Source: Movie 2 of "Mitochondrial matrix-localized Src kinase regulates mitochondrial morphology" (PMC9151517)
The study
The authors ask whether the tyrosine kinase Src has a role in mitochondrial dynamics. They compare mouse embryonic fibroblasts (MEFs) with and without Src, and also change Src levels in other cells, using fixed and live imaging.

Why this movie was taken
It is one of the live recordings used to count mitochondrial fusion and fission events. The cell is a Src−/− MEF (SYF line, lacking Src and also Yes and Fyn; the comparison line lacks only Yes and Fyn). It expresses mtGFP, a GFP targeted to the mitochondrial matrix (green). No drug treatment is mentioned. The yellow-outlined square at lower left appears enlarged in the inset at lower right, which covers part of the field. Arrows, if present, were added by the authors. The printed clock, apparently min:s, runs from 00:00 to 07:42 over 43 frames, about 11 s apart; the methods state imaging every 2.5 s for 450 s. No scale bar is visible in the frames supplied.

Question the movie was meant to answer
Do individual mitochondria join or divide in a cell without Src, and how often?

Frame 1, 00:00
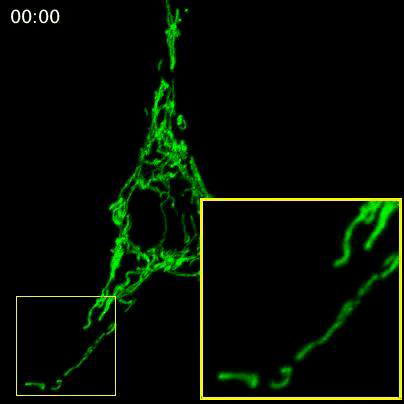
This fibroblast's mitochondria form a branched population that is continually remodelled. From other work, mitofusins join outer membranes, OPA1 joins inner membranes, and Drp1 rings constrict and divide tubules, often where ER wraps them; motors on microtubules bring partners together or pull them apart. Fusion lets matrix contents mix, while fission yields units that can be transported or removed. Because mtGFP fills the matrix, continuous signal suggests a shared compartment, but touching ends closer than the resolution limit can look the same. The experiment asks whether joining and dividing continue without Src; Yes and Fyn are missing too, so the Yes/Fyn-deficient line is the needed comparison.

At the start, the cell keeps long, interwoven mitochondria around the dark, mtGFP-free nucleus and along its tapering extensions, so lacking these kinases has not reduced the network to fragments here. In the boxed extension they are sparse enough to follow singly: a short rod lies farthest out, then a hooked one, then a long, thin chain leading back toward the cell body, with two brighter tubule ends nearby. The chain's dim, narrow points could be constrictions before fission, separate mitochondria lying end to end, or stretches slightly out of focus. Only their behaviour over time can tell these apart.

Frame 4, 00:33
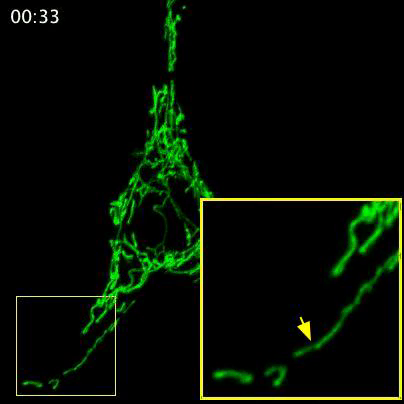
The long mitochondrion in the boxed extension is narrowed close to its outer tip, the likeliest place for it to divide. The neck is present in every frame at nearly the same place, but its depth fluctuates: its mtGFP partly refills at 00:22, then falls again to about half that of the outer stretch, where the authors' arrow now marks it. mtGFP still bridges it, so no division is visible yet. Its fixed position favours a real constriction, although the fluctuation leaves focus changes, or two mitochondria touching end to end, possible. In other cells, ER and actin narrow such sites before Drp1 assembles and completes the cut, typically over tens of seconds; neither is labelled here.

By contrast, the dim mid-chain gap fills in within seconds and the innermost junction fades and returns, so neither counts as a clear fission or fusion.

The hooked mitochondrion curls nearly closed, then reopens in another orientation, and a brighter tubule extends its free end outward, probably through motor or microtubule forces. Without Src, mitochondria remain mobile and flexible.

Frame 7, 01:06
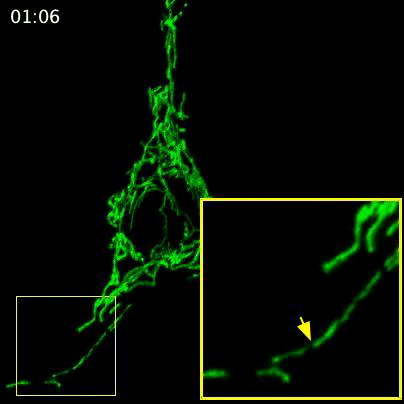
The outer end of the long mitochondrion is being drawn toward the cell's periphery, while the neck behind it narrows further. Over about 30 s its tip advances to the hooked mitochondrion, and the outer segment roughly doubles in length and becomes dimmer than the part behind the neck. Stretching would explain this, since a thinner tubule holds less mtGFP per unit length. A kinesin pulling the tip along a microtubule is a likely source, and in other cells such tension can help a constriction divide.

mtGFP at the marked neck drops by about half at 00:44 and stays low through 01:06, at roughly a third of the already dim outer segment. This fits late constriction or a division just completed. The pieces have not moved apart, so fission is not yet established. The tip's approach to the hooked mitochondrion likewise shows proximity, not fusion.

The outermost rod also moves outward, partly leaving the box with little change in length, and the hook opens. The chain's innermost junction is dark again, but it has recovered before, so it still does not count as a division.

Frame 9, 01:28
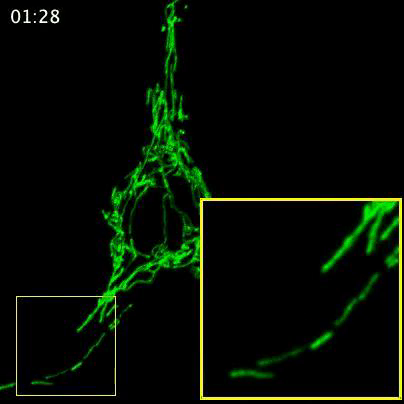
The long mitochondrion is breaking up into visibly distinct segments. Behind the marked neck, the next stretch condenses into a short, bright rod, while the tubule on its inner side thins and then a dark gap opens there. Matrix drawn into a shortening rod would explain both, perhaps through recoil as tension along the tubule changes; a focus shift is possible. The gap is one frame old and chain gaps have closed before, so a second fission is only a candidate; in neurons the inner compartment alone can constrict repeatedly before division (PMC5472732).

At the neck, the dim outer segment lengthens outward while the rod's outer end stays put. From 01:17 to 01:28 its total mtGFP hardly changes although it grows longer, and the brightness step beside the rod stays sharp. Both fit a matrix already closed off, since matrix GFP spreads within about 2 s in other cells (PMC3981180), but different diameters could also produce the step. Faint signal still lies near the junction, so separation remains unproven, although the authors' arrow has gone.

The hooked mitochondrion straightens and moves outward behind the outermost rod, which has left the box. It now runs alongside the outer segment's tip without visibly joining it, so transport continues without a demonstrated fusion.

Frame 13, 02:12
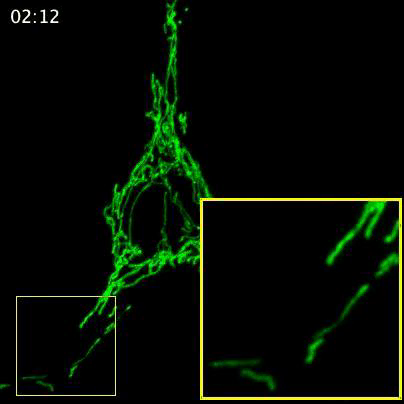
The long mitochondrion has now very probably divided at the marked neck, and its outer daughter is carried away toward the periphery. The last faint mtGFP bridge dwindles by 01:50. The outer segment then jumps clear within about 11 s and slows, keeping roughly its length, which looks like motor transport of a released unit. It carries nearly the same total mtGFP after release as at 01:28–01:39, so its matrix was probably already closed off before the pieces parted. Two mitochondria parting from end-to-end contact is not fully excluded. Still, division evidently does not require Src, Yes or Fyn, although one event says nothing about rate.

The second fission candidate weakens: mtGFP refilled the gap inward of the bright rod within about 11 s. The rod then kinks and now sits slightly offset from the thin tubule, perhaps because pull from the lost segment has gone, so a bend or two overlapping ends are both possible.

The daughter slides past the formerly hooked mitochondrion, which bends again. They stay visibly separate, so passing close did not lead to fusion.

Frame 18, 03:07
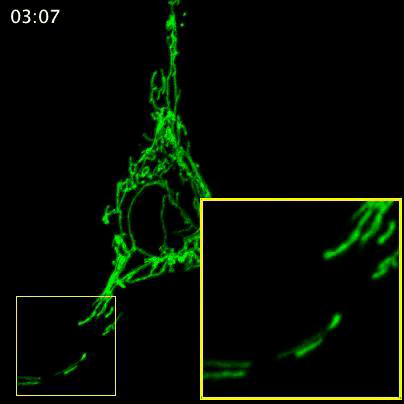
The second break in the long mitochondrion looks real again: a thin tubule slides outward past the bright rod as though the two are separate units. The tubule's outer tip first shows faintly beyond the rod at 02:34, is lost from that position at 02:45, and projects clearly from 02:56, while its inner end moves steadily outward too, as expected if a motor hauls a whole mitochondrion along a microtubule. The gap refilling that I took as weakening this fission may therefore have been overlapping ends. A thin side tubule drawn from the rod itself remains possible, and I cannot tell whether the units divided recently or had only been touching.

The tubule's inner end condenses into a bright bulb behind a narrow neck, a new constriction candidate. mtGFP there is almost gone at 02:34, then bridges it again faintly from 02:45 to 03:07. The bulb's widening gap from the next mitochondrion inward shows that junction is now open.

Farther out, the formerly hooked mitochondrion straightens and draws level with the released daughter. They lie side by side yet stay distinct, so prolonged proximity has not produced visible fusion.

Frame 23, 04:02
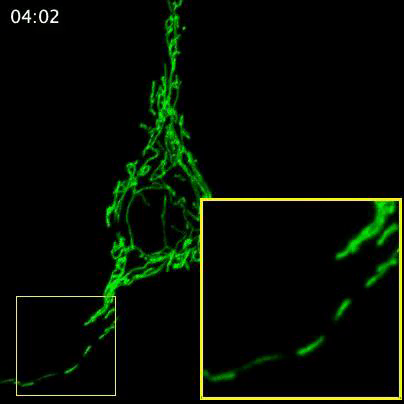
The thin tubule has now separated from both neighbours, strongly supporting the view that the long mitochondrion's remnant is at least three units. A gap opens at its neck beside the inner bulb by 03:18, but faint mtGFP bridges it again at 03:29–03:40, either because a very thin link persisted or because the ends touched again. The tubule then pulls away by 03:51 and clears the bright rod by 04:02, ruling out a side branch still attached to it. Fission at the neck is therefore likely, though parting from contact remains possible.

The tubule backs inward before its rapid outward run, as expected if opposing motors, probably kinesin and dynein, compete or a tether holds it until release. Its tip now nearly meets a mitochondrion farther out, but that is only proximity.

The outer side-by-side pair slides apart, so their long contact did not produce stable fusion. Nearer the cell body, two tubules close into one thick strand: a fusion candidate, or simply unresolved overlap.

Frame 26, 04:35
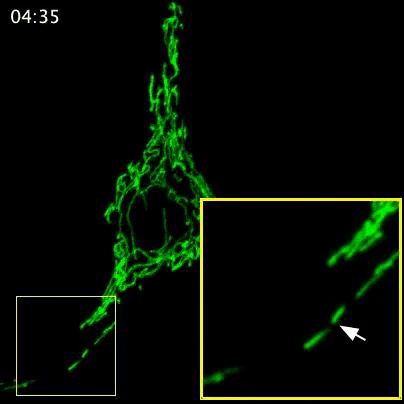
The cell is bringing two pieces of the long mitochondrion back together, end to end, now that the thin tubule once between them has left. The bright rod backs inward while the short inner rod (the former bulb) inches outward. Most of their gap closes by 04:24, leaving a narrow dark break marked by the authors' arrow at 04:35. Opposing motors on a shared microtubule track probably align them. Mitofusins could then tether the tips, but mtGFP does not bridge the break, so this is a fusion candidate only.

Meanwhile the thin tubule slides outward over or alongside the next mitochondrion, and a thin tail reappears inward of that brighter body at 04:35. This could be overlap or joining; only coordinated movement or matrix mixing would support fusion.

Near the cell body, the thick strand I called a fusion candidate opens along most of its length into separate tubules at 04:13, so it was most likely close apposition. Its outer part stays unresolved, and a third short tubule then draws alongside, so the bundle is crowded again by 04:24–04:35.

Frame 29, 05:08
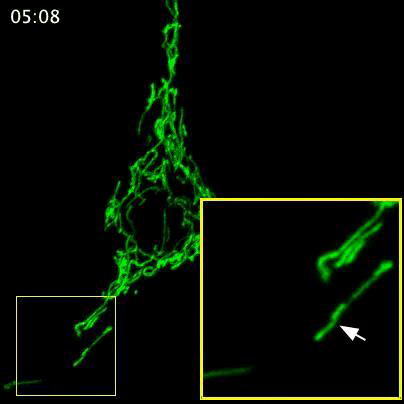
The two pieces of the long mitochondrion have now met end to end, making the marked junction the best fusion candidate so far. The outer rod keeps backing inward, extending a thin, faint tip toward the nearly stationary inner rod. A dark break persists through 04:57, then mtGFP bridges it at 05:08 as the outer rod takes its largest inward step. Dynein-driven transport probably supplied the approach, with mitofusins and OPA1 then joining the membranes. This is only one frame of continuity, however, so touching or overlapping tips remain possible; moving as one unit or evening out in brightness would strengthen the case.

The next tubule inward also slides outward, its leading part thinning until its faint tip reaches the inner rod, leaving a bright bulb at its rear. That contact is a second, weaker candidate.

Farther out, the bright body moves outward while the thin tail extends inward. Such opposite movement favours overlap over fusion, although matrix shifting along one tubule is possible.

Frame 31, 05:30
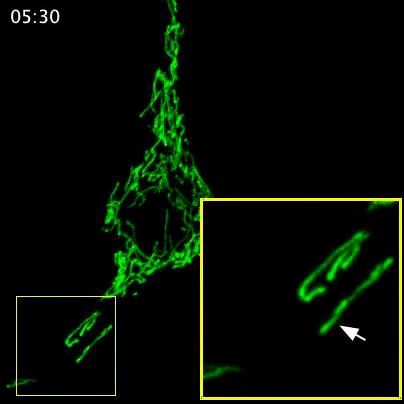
Joining of the two outer pieces of the long mitochondrion is now better supported. mtGFP bridges the arrowed junction for a third consecutive frame, as expected if the membranes fused and the matrices connected. A slight neck remains, steady at about 60% of the brightness on either side since 05:08, so the join has held but not evened out. The outer tip moves slightly farther inward, mostly by 05:19, so tight overlap is still possible. If this is fusion, it does not require Src, Yes or Fyn.

The second candidate fails its first test: a dark gap parts the next tubule from the rod at 05:19. A thin bridge returns at 05:30, perhaps only renewed contact. That tubule's rear bulb spreads outward into two swellings, suggesting matrix redistribution.

Nearby, a hooked tubule loses its apparent link to the mitochondria nearer the cell body by 05:19, then slides away at similar length: fission or release from contact. Its bend leads while its free end curls back, so motors probably pull along its side rather than at its tip.

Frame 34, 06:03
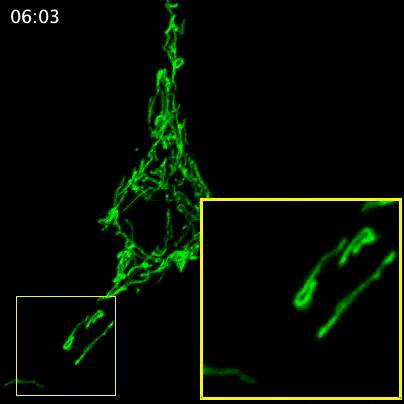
The long mitochondrion's outer segments are now behaving as one continuous tubule, so the second fusion candidate, which failed at 05:19, has become credible. The thin bridge inward of the arrowed site stays filled with mtGFP in every frame since 05:30. The outer rod shortens and thickens at 05:41, when the slight neck at the arrowed site evens out. By 06:03 the rod has thinned, blurring the brightness step at the inner bridge, while the whole tubule straightens and lengthens by about a tenth. Matrix redistribution through joined membranes, with tension from opposing motors, would explain this. Tight overlap of sliding units is not fully excluded, and a slight neck beside a brighter inner end remains.

The hooked tubule's inner end slips outward by 05:41 and its curled end folds back against its shaft. The neighbouring hairpin then moves inward, opening a clear gap by 06:03. They are therefore separate units, though this does not tell us whether they divided recently or were merely touching.

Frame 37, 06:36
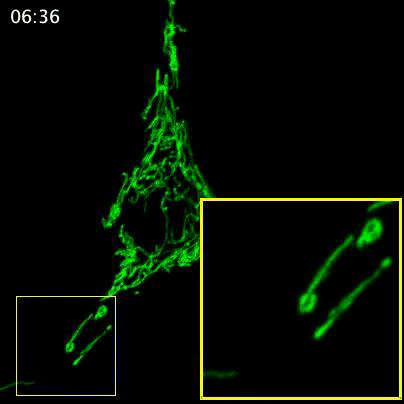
The two coiled mitochondria are folding into compact rings. The hooked tubule's folded end rounds into an open loop by 06:25, then tightens at 06:36 as its shaft straightens, with little change in its outward position. The neighbouring hairpin also closes up, leaving a ring with a short tail. Motor forces along the tubule or membrane bending could coil it. A tip fusing to its own shaft would also make a ring, but mtGFP cannot distinguish that from contact. The two units end close together, yet a dark gap persists, so there is no fusion between them.

The long mitochondrion remains continuous and nearly constant in length until 06:25, then shortens by about 6% from its inner end while its outer tip barely moves. A sideways step now appears in its outer half, which slightly weakens the earlier case for fusion because overlapping units could produce it; a kink could too. Near the inner end, the neck beside the bright bulb, already thin at 06:03, dims to about a third of the bulb's brightness: a fission candidate, still faintly bridged by mtGFP.

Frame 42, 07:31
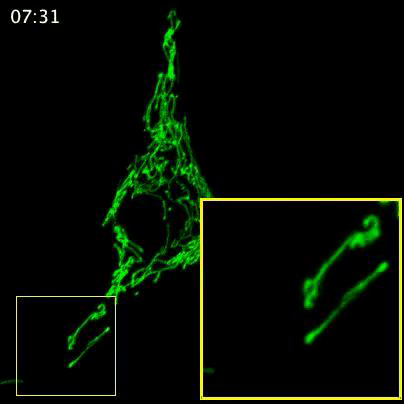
The hooked tubule and its ringed neighbour, separate at 06:36, have now met, making a new fusion candidate. The hooked tubule's tip reaches its partner near the outer end, beside the short tail rather than squarely tip to tip. The gap narrows until they seem to touch at 06:58, reappears at 07:09, then fills with mtGFP at 07:20 and 07:31. This fits tentative tethering, perhaps by mitofusins, before stable joining, but two frames cannot exclude renewed contact or overlap. As they connect, the neighbour's ring uncoils into an open hook, so it was probably a folded tubule rather than one sealed to itself. The shaft kinks and straightens while its outer loop elongates and refolds, suggesting changing motor or tether forces.

The long mitochondrion does not divide at its inner neck. By 06:58 the neck has gained a little mtGFP and the bulb beyond it has lost its brightness; the neck is about twice as bright by 07:20, and the bulb re-forms by 07:31. Total mtGFP stays nearly constant, so matrix probably shifted along a connected tubule, though focus could contribute. The sideways step also softens, and both ends shift outward with overall length changing little. Such coordinated behaviour strengthens the earlier fusion interpretation and favours a kink over sliding units, though brightness remains uneven. Without Src, Yes or Fyn, mitochondria still repeatedly meet, separate and apparently join.

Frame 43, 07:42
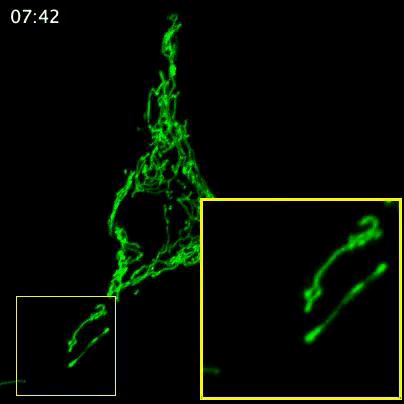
The hooked tubule and its former neighbour hold their junction for a third consecutive frame, so fusion is better supported. mtGFP runs across the junction without a dip as the shaft bows and the inner hook opens wider. The outer loop refolds into a tight ring with a tail, which could still be simple overlap.

The long mitochondrion keeps its length and loses its sideways step, favouring a kink over sliding units. Its beading sharpens: end bulbs and a mid-tubule swelling brighten while the necks between them, including the inner one that had refilled, become thin and dim again. Membrane tension or constriction could cause this, and light stress can bead mitochondria in fibroblasts labelled with other dyes (PMC11853634); the necks are bridged, so no division is shown.

Beside the nucleus, a mitochondrial bundle swings back inward within 11 s, its tip nearing the cluster it had lain against at 07:20. Cytoskeletal forces or cell-shape change probably move it, without demonstrated joining.

At the movie's end, one probable fission, a second likely one and several fusion candidates indicate that remodelling continues without Src, Yes or Fyn. Src's specific effect on its rate requires counts against the Yes/Fyn-deficient line.

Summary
Mitochondria in this fibroblast form a dense network around the nucleus, with sparse units in the extensions. Motors on microtubules probably carry them together and apart; in other cells, Drp1 divides them and mitofusins and OPA1 join them. Here, a long mitochondrion had a neck of fluctuating depth from the start. By 01:28 it showed a sharp brightness step there, and by 02:12 its outer part had moved away, very probably after division. That part held nearly constant total mtGFP from 01:17 through release, so its matrix had probably closed off before the pieces parted. A thin tubule then slid past a bright rod and cleared both neighbours by 03:51–04:02, a second likely fission. Remaining pieces approached end to end (04:35), were bridged by mtGFP at 05:08, evened out at 05:41, and by 06:03 moved largely as one tubule. A neighbouring hooked tubule coiled, then stayed joined to its partner for three frames (07:20–07:42). Many other contacts parted again. At the end the network was still largely tubular, and the long mitochondrion had gathered its matrix into swellings linked by thin necks.

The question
Partly. Mitochondria in this cell without Src, Yes and Fyn very probably divide and probably join. The best fission is the marked neck (00:22–02:12), with another likely at 03:18–04:02; the parting of the bright rod from the thin tubule (01:28–02:56) could be a third, or two overlapping units. The best fusion is the arrowed junction (04:35–06:03), followed by the bridge inward of it (05:30–06:03) and the hooked pair (07:20–07:42). That makes about two likely fissions and up to three candidate fusions in under eight minutes in one boxed region. The authors' matching Src+/+ recording also shows mitochondria meeting and parting and marks one representative event of each kind; if the same arrow convention holds here, they too read the first site as fission and the second as fusion. These numbers are not a rate for the cell, because the crowded network cannot be scored. mtGFP alone cannot separate fusion from tight contact: apparently fused mitochondria may not exchange matrix protein (PMC3981180), and the inner compartment can constrict repeatedly before division (PMC5472732). Src's effect requires counts from the Yes/Fyn-deficient line.

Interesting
First, the joins in the long mitochondrion followed end-to-end meetings, and the hooked tubule joined by its tip, beside its partner's tail, whereas the released daughter and its neighbour lay side by side (about 02:56–03:29) and parted. Tips may be favoured for fusion, or tracks may simply align them. Confidence is low, with few events. Photoactivating matrix GFP in one partner and scoring transfer by contact geometry would test this.

Second, pieces that had probably belonged to one mitochondrion seemed to rejoin within one to two minutes of separating. In wild-type MEFs, fission followed by fusion was the most frequent sequential pattern (PMC3359327), so this need not reflect loss of Src. Shared tracks or retained fusion competence could favour reunion. Confidence is moderate for the reunion and low for the cause. Membrane-potential dye and labelled microtubules would help.

Third, tubules folded into hooks and ring-like loops (06:03–06:36), and the long one became beaded (07:42), its mtGFP shifting between swellings while the total stayed nearly constant. Coiling could reflect unbalanced motor pull, and beading could reflect membrane tension, calcium or light stress, which beads fibroblast mitochondria stained with red dyes (PMC11853634). Confidence is high for the shapes, low for the cause. Varying light dose, depolymerizing microtubules and imaging calcium, in both cell lines, would separate these explanations.

